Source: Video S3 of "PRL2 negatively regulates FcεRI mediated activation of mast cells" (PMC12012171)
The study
The authors ask what the phosphatase PRL2 (gene Ptp4a2) does in mouse mast cells responding to antigen through the IgE receptor FcεRI. They compare mast cells grown from bone marrow of wild-type (WT) mice and of mice with a myeloid conditional knockout of PRL2 (KO).

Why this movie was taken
To follow calcium and granule release together in single living cells. Left panel: a WT cell; right panel: a KO cell. Cells were sensitized with anti-DNP IgE, loaded with Fluo-8 AM (green, reports intracellular calcium) and stimulated with the antigen DNP-BSA in medium containing Av.SRho (red, fluorescent avidin that labels granule structures exposed to the outside). Confocal time-lapse, 63× oil objective, 37 °C, 5% CO2. The methods describe a 2 min baseline before antigen; whether the movie includes it is not certain. The printed clock runs from 0.000 to 29.829 min. No scale bar is visible in the frames supplied.

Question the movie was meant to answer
How do the green and red signals change over time in each cell, when and where, and do the two genotypes differ?

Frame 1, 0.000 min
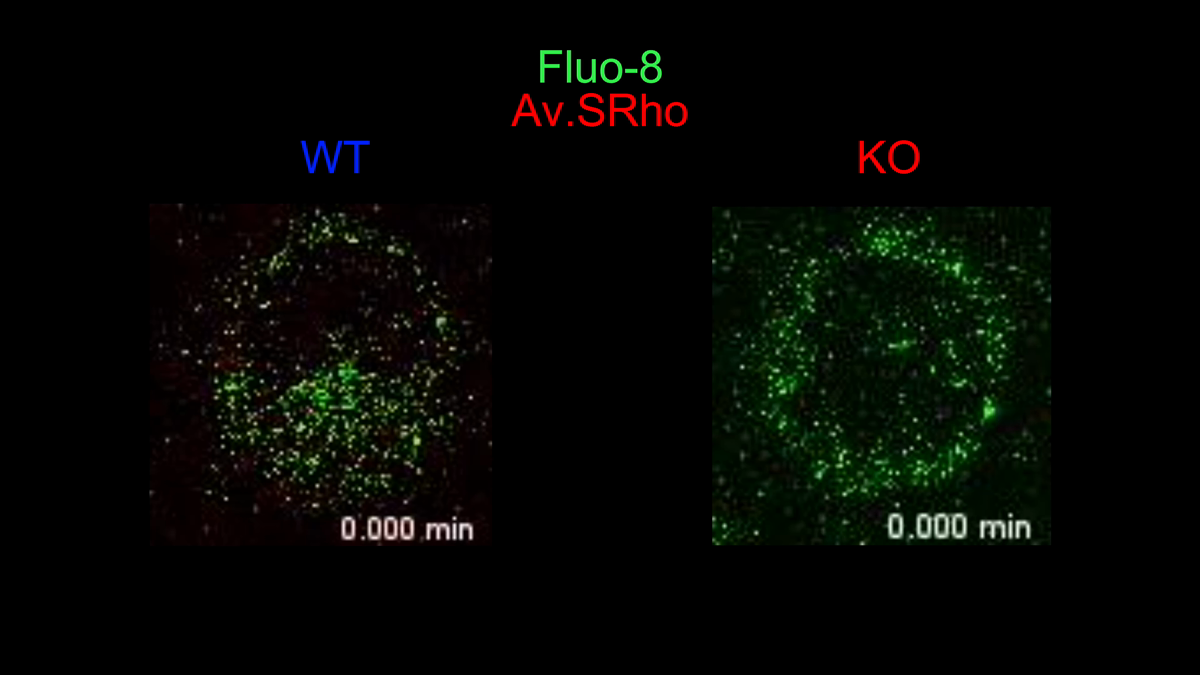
Each panel follows one bone-marrow-derived mast cell, a secretory cell packed with granules that hold histamine and proteases on a densely charged serglycin matrix, whose side chains are heparin or chondroitin sulfate (PMC6060404). IgE already sits in its FcεRI receptors. In mast cells generally, multivalent DNP-BSA crosslinks these receptors, and Lyn and Syk then activate PLCγ. The resulting IP3 empties calcium from the ER, and STIM1 opens Orai channels so that calcium entry sustains the rise. Calcium, together with PKC, drives granules to fuse with the plasma membrane. Fluo-8 reports the calcium step; Av.SRho, kept outside the cell, can bind the anionic granule matrix, heparin above all (PMC5996070), only once fusion exposes it. The comparison asks whether losing the phosphatase PRL2 alters either step, or the coupling between them.

Both cells appear to be at rest, with low cytosolic calcium: Fluo-8 gives only sparse, grainy signal, much of it probably detector noise at low light. In the WT cell it is denser on one side, and in the KO cell it forms a peripheral band around a darker interior, which probably reflects where the nucleus and granules leave room for dye-filled cytoplasm. Neither cell shows distinct Av.SRho patches, so there is no sign of granule exposure yet. Whether antigen is already present cannot be told, and brightness between panels may not be directly comparable.

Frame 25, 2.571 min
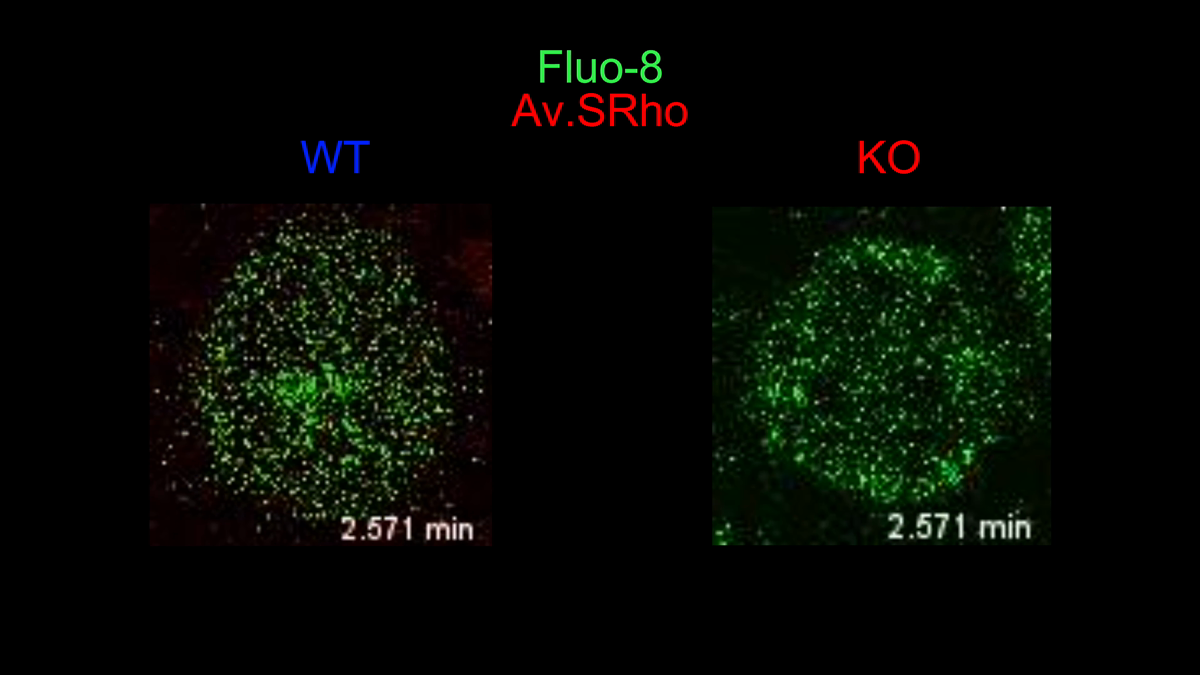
Both cells switch on a cell-wide calcium rise, abruptly and at the same moment. Between 2.314 and 2.571 min, one time point apart, Fluo-8 signal above background nearly doubles in each cell. It fills the formerly dark upper part of the WT cell at once and begins to fill the hollow interior of the KO cell, whose rim also brightens. The WT cell also filled for a single time point at 1.286 min and then returned to its resting pattern, perhaps an isolated calcium spike; no matching transient is visible in the KO cell.

The filled regions probably include the nucleus, which calcium can enter through nuclear pores. If so, they were not simply short of dye, as I suggested earlier. A focus shift could fill one cell, but hardly two separate cells together with little change in outline. The timing fits antigen arriving after the 2 min baseline, with IP3-driven store release and calcium entry, although the addition is not marked.

Neither cell shows a clear Av.SRho patch at its surface; the faint haze beside the WT cell lies outside it. Calcium therefore changes before any detectable granule exposure, and the two genotypes respond together and by a similar factor.

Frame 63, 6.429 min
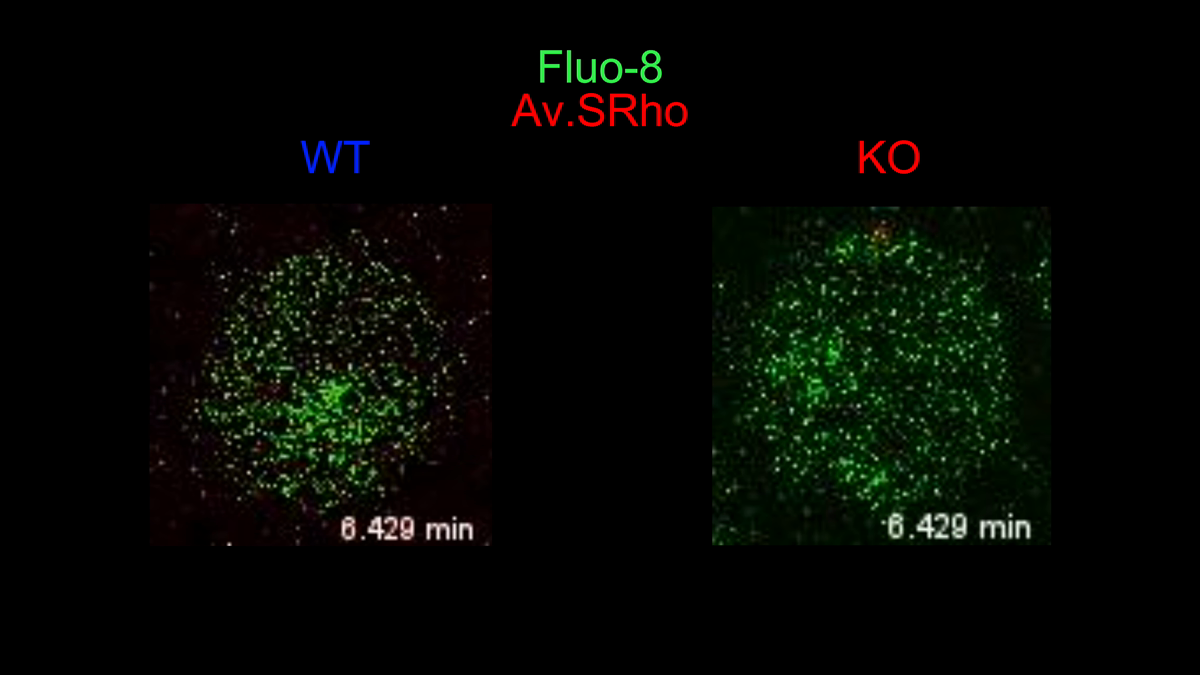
Both cells hold the calcium rise that began at 2.571 min, as expected when calcium entry takes over from store release. Fluo-8 eases from its first level but stays well above the resting level in each cell through 6.429 min, so this is a step to a plateau, not a brief spike. The WT cell keeps a Fluo-8-rich zone beside its sparser upper region. That zone was already denser at rest, so thicker or more dye-rich cytoplasm beside the nucleus probably contributes to it. Its outline also shrinks slightly, through rounding or a focus shift.

In the KO cell, the Fluo-8 rim stays brighter than the interior until about 4 min, then breaks up as signal evens out across the cell, while brighter patches and dark pockets change place between time points. Cytoplasm and organelles are probably rearranging, or the cell is moving through the focal plane; calcium flickers are possible but not resolved.

A small Av.SRho spot now sits at the KO cell's upper edge, possibly the first granule matrix exposed by fusion, about 4 min after the calcium step. Earlier faint specks did not last, so it must persist to count as exocytosis. WT shows no comparable surface spot, but one spot does not establish a genotype difference.

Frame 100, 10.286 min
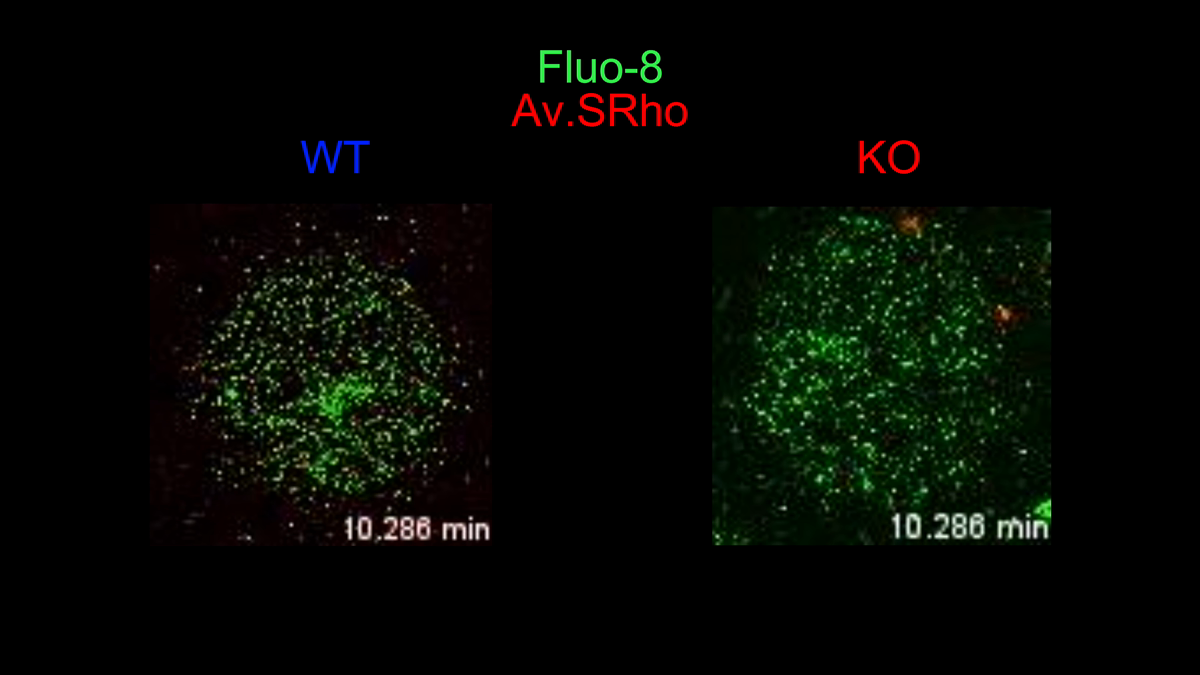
The KO cell has probably begun to degranulate, one site at a time. The Av.SRho spot at its upper edge persists, brightens until about 8.2 min and stays at the margin with only small shifts, so it now meets the test I set at 6.429 min. A second spot appears on another side of the cell by 9.515 min and is there again at 10.286 min. In mast cells the granule matrix often stays attached after fusion, so avidin could keep loading as the pore widens, though drift into focus could also explain the brightening. Both spots lie at or just outside the Fluo-8 margin, so adherent debris is not excluded.

Neither spot comes with a further cell-wide Fluo-8 rise: both cells stay on the raised plateau reached after 2.571 min, which slowly declines. Sustained calcium may be enough to support fusion, with local calcium near open Orai channels perhaps setting where it happens.

The WT cell shows no lasting Av.SRho spot although its calcium is raised too. Its Fluo-8-rich zone narrows to a compact central focus, possibly dye trapped in organelles rather than cytosolic calcium. Exposure is so far detected only in the KO cell, in one optical plane.

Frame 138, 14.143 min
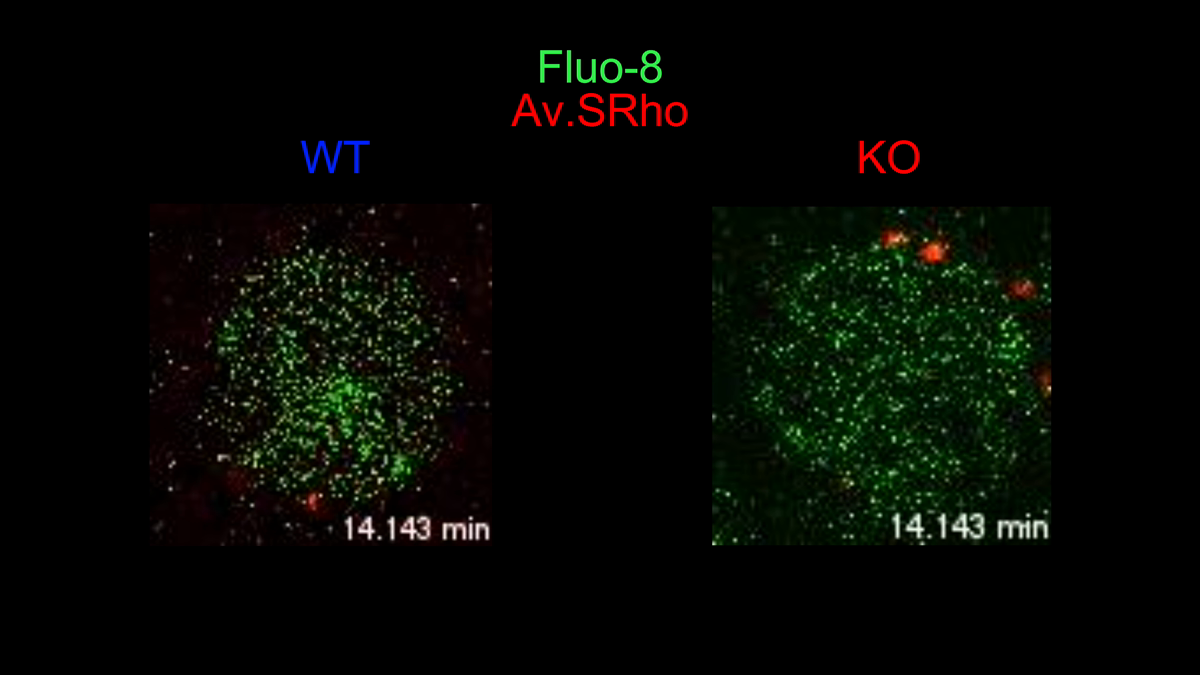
Both cells now probably have granule matrix exposed to the medium, the KO cell earlier and at more sites. By 10.8 min the KO cell carries a close pair of Av.SRho spots at its upper edge, where I had seen one, and the spot on its flank remains. A further spot appears on that flank at 14.143 min, partly cut off by the panel. The pair keeps its spacing, as expected of matrices held at fusion sites. All the spots fade together at 13.372 min and then return, which points to a focus shift, so brightness alone cannot report matrix loading.

The WT cell shows its first lasting spot, faint at its lower margin from about 12.1 min and clear from 13.372 min. Its exposure is therefore detected some 6 min after that in the KO cell.

Fluo-8 stays on its raised plateau in both cells; the WT central focus persists and the KO patches keep shifting. Both calcium steps came together and were alike in relative size, so these two cells give no calcium difference that would explain the earlier KO exposure. Loss of PRL2 might ease fusion, or local or unresolved calcium might differ; one cell per genotype cannot tell.

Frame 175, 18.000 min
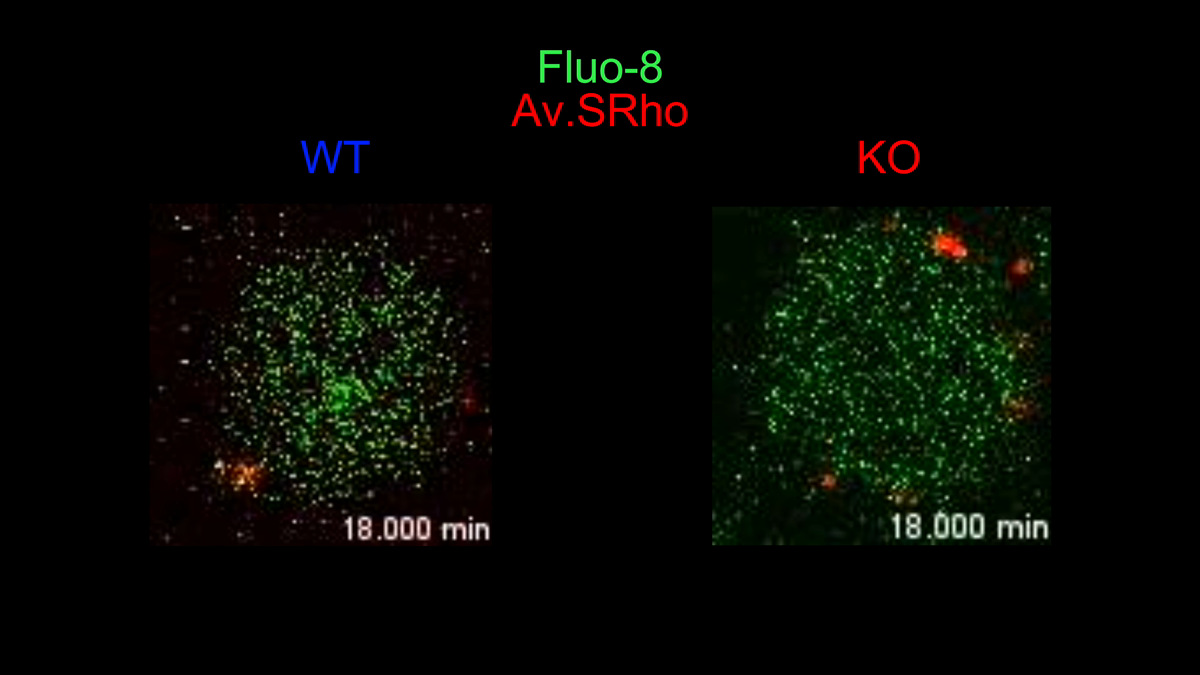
Granule matrix is probably being exposed at more sites around the KO cell, while the WT cell's main site settles at one place on its margin. In the KO cell, Av.SRho still marks the upper edge and flank, and a spot on the opposite lower margin recurs from about 14.4 to 18.000 min. Others at the base and flank are fainter and intermittent. The upper-edge signal dims near 15.4 min, then returns larger and brighter by 16.715 min, as if more matrix were exposed or neighbouring sites had merged, although focus shifts contribute.

In the WT cell, the lower-margin spot I called lasting at 14.143 min is gone by 15.943 min. A cluster beside it, only a haze before, appears by 14.658 min and persists. Its overlapping Fluo-8 specks could be a thin cell process or bleed-through.

Fluo-8 holds its raised plateau in both cells; the WT central focus weakens and returns, while KO signal is more even. Exposure thus continues while calcium stays raised, with no new bulk rise, and appears more widespread in this KO cell.

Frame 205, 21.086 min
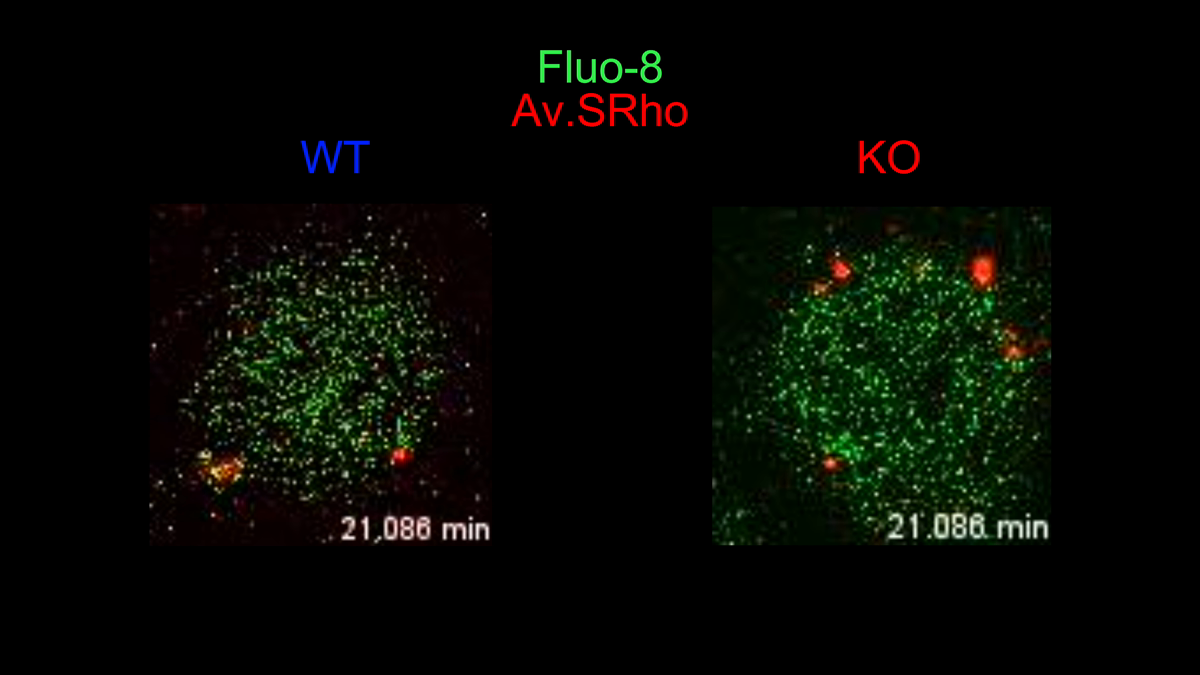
The WT cell has probably exposed granule matrix at a second site, so its exocytosis is no longer confined to one place. An Av.SRho spot, faint on its lower margin from about 18.3 min, is clear across from the older cluster by 20.058 min and still there at 21.086 min. The cluster itself persists, as expected of matrix retained after fusion.

The KO cell's exposed sites partly turn over in this plane. A weak signal on its far upper margin from 19.543 min becomes a sharp spot at 21.086 min, while lower-flank and basal spots fade. The upper-edge signal, which separates into two spots near 19.029 min, supports neighbouring sites rather than one growing granule. Focus shifts, matrix release or cell movement could explain the losses.

Fluo-8 keeps its raised plateau in both cells. At 21.086 min the whole KO cell reads about a quarter above that plateau for one time point, with a brighter patch beside the lower Av.SRho spot. This could be a brief calcium spike with a local peak, but it is too short to link to fusion and sampling noise is not excluded. The WT central focus becomes diffuse.

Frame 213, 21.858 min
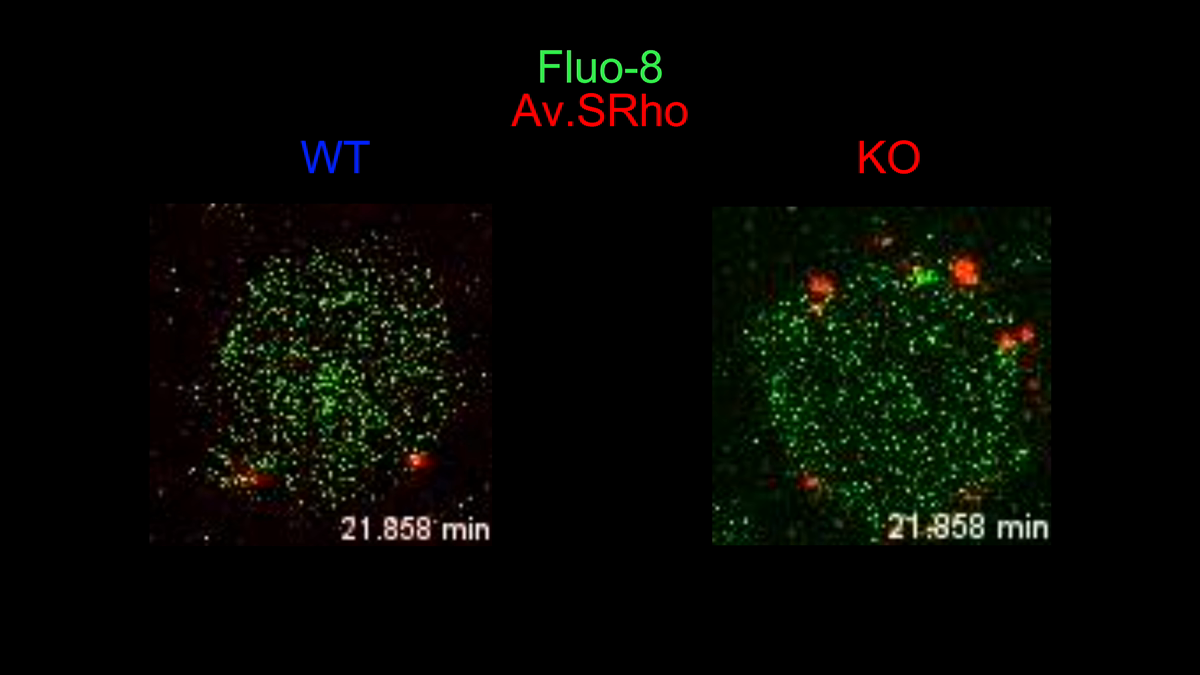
Both cells probably hold on to already exposed granule matrix over this interval rather than opening clear new sites. The KO cell's upper-edge Av.SRho spot stays bright, and the far-upper spot that sharpened at 21.086 min persists as a broader signal, so it now counts as a lasting site. The flank signal alternates between one and two spots, probably neighbouring matrices crossing the focal plane. The spots broadly shift together with the cell, as expected if matrix stays attached, though stage drift could do the same to adherent debris.

The KO cell's extra Fluo-8 brightness at 21.086 min, and its patch beside the lower spot, are gone by 21.343 min while the spot remains. The whole cell brightens again for one time point at 21.601 min, and a new patch sits near the upper-edge spot at 21.858 min. These could be brief calcium spikes on the plateau, or, for the patches, dye-rich organelles or a thin process moving through focus; none is followed here by clear new exposure.

The WT cell keeps both sites, its cluster weaker and more spread out. Its central Fluo-8 focus re-forms by 21.601 min, then loosens, and its calcium plateau shows no comparable flicker.

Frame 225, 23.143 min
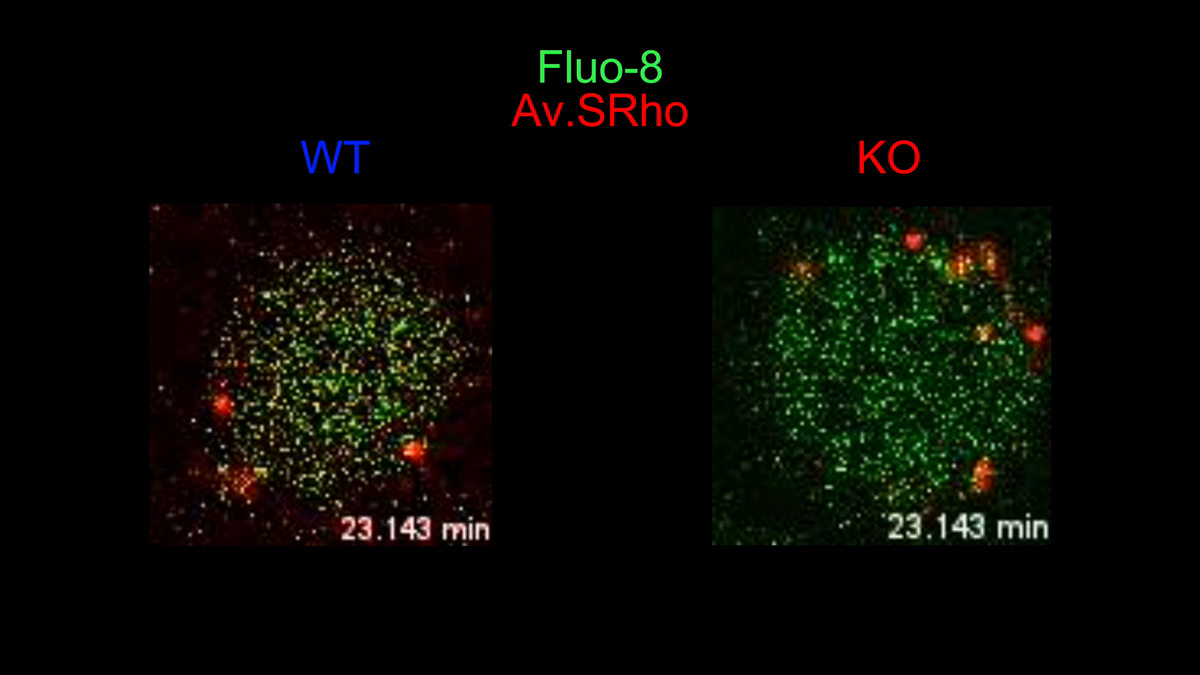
Both cells probably expose granule matrix at further places, so fusion seems to continue more than 20 min into the recording. In the KO cell, Av.SRho marks a new site at the top margin from 22.115 min, sharp by 22.372 min, and a lower-flank site that strengthens from a faint spot to a bright one by 22.629 min; both persist. The bright upper-edge spot dims and spreads into a band along the margin by 22.886 min, then looks like two clumps. Exposed matrix may be swelling or dispersing, or several sites may be crossing focus.

The KO flank pair moves apart, one spot now inside the Fluo-8 margin. Independent matrices on a moving membrane would fit, as would a site above or below the plane. The opposite lower spot fades.

The WT cell gains a third site, above its older cluster, at 22.886 min and brighter at 23.143 min, narrowing the contrast with KO. A faint spot on its opposite flank at 22.886 min does not last. At 23.143 min alone, Av.SRho signal speckles the whole WT interior as Fluo-8 also reads high, which is probably noise or bleed-through, perhaps on a brief calcium spike. Both cells otherwise stay on their raised Fluo-8 plateau.

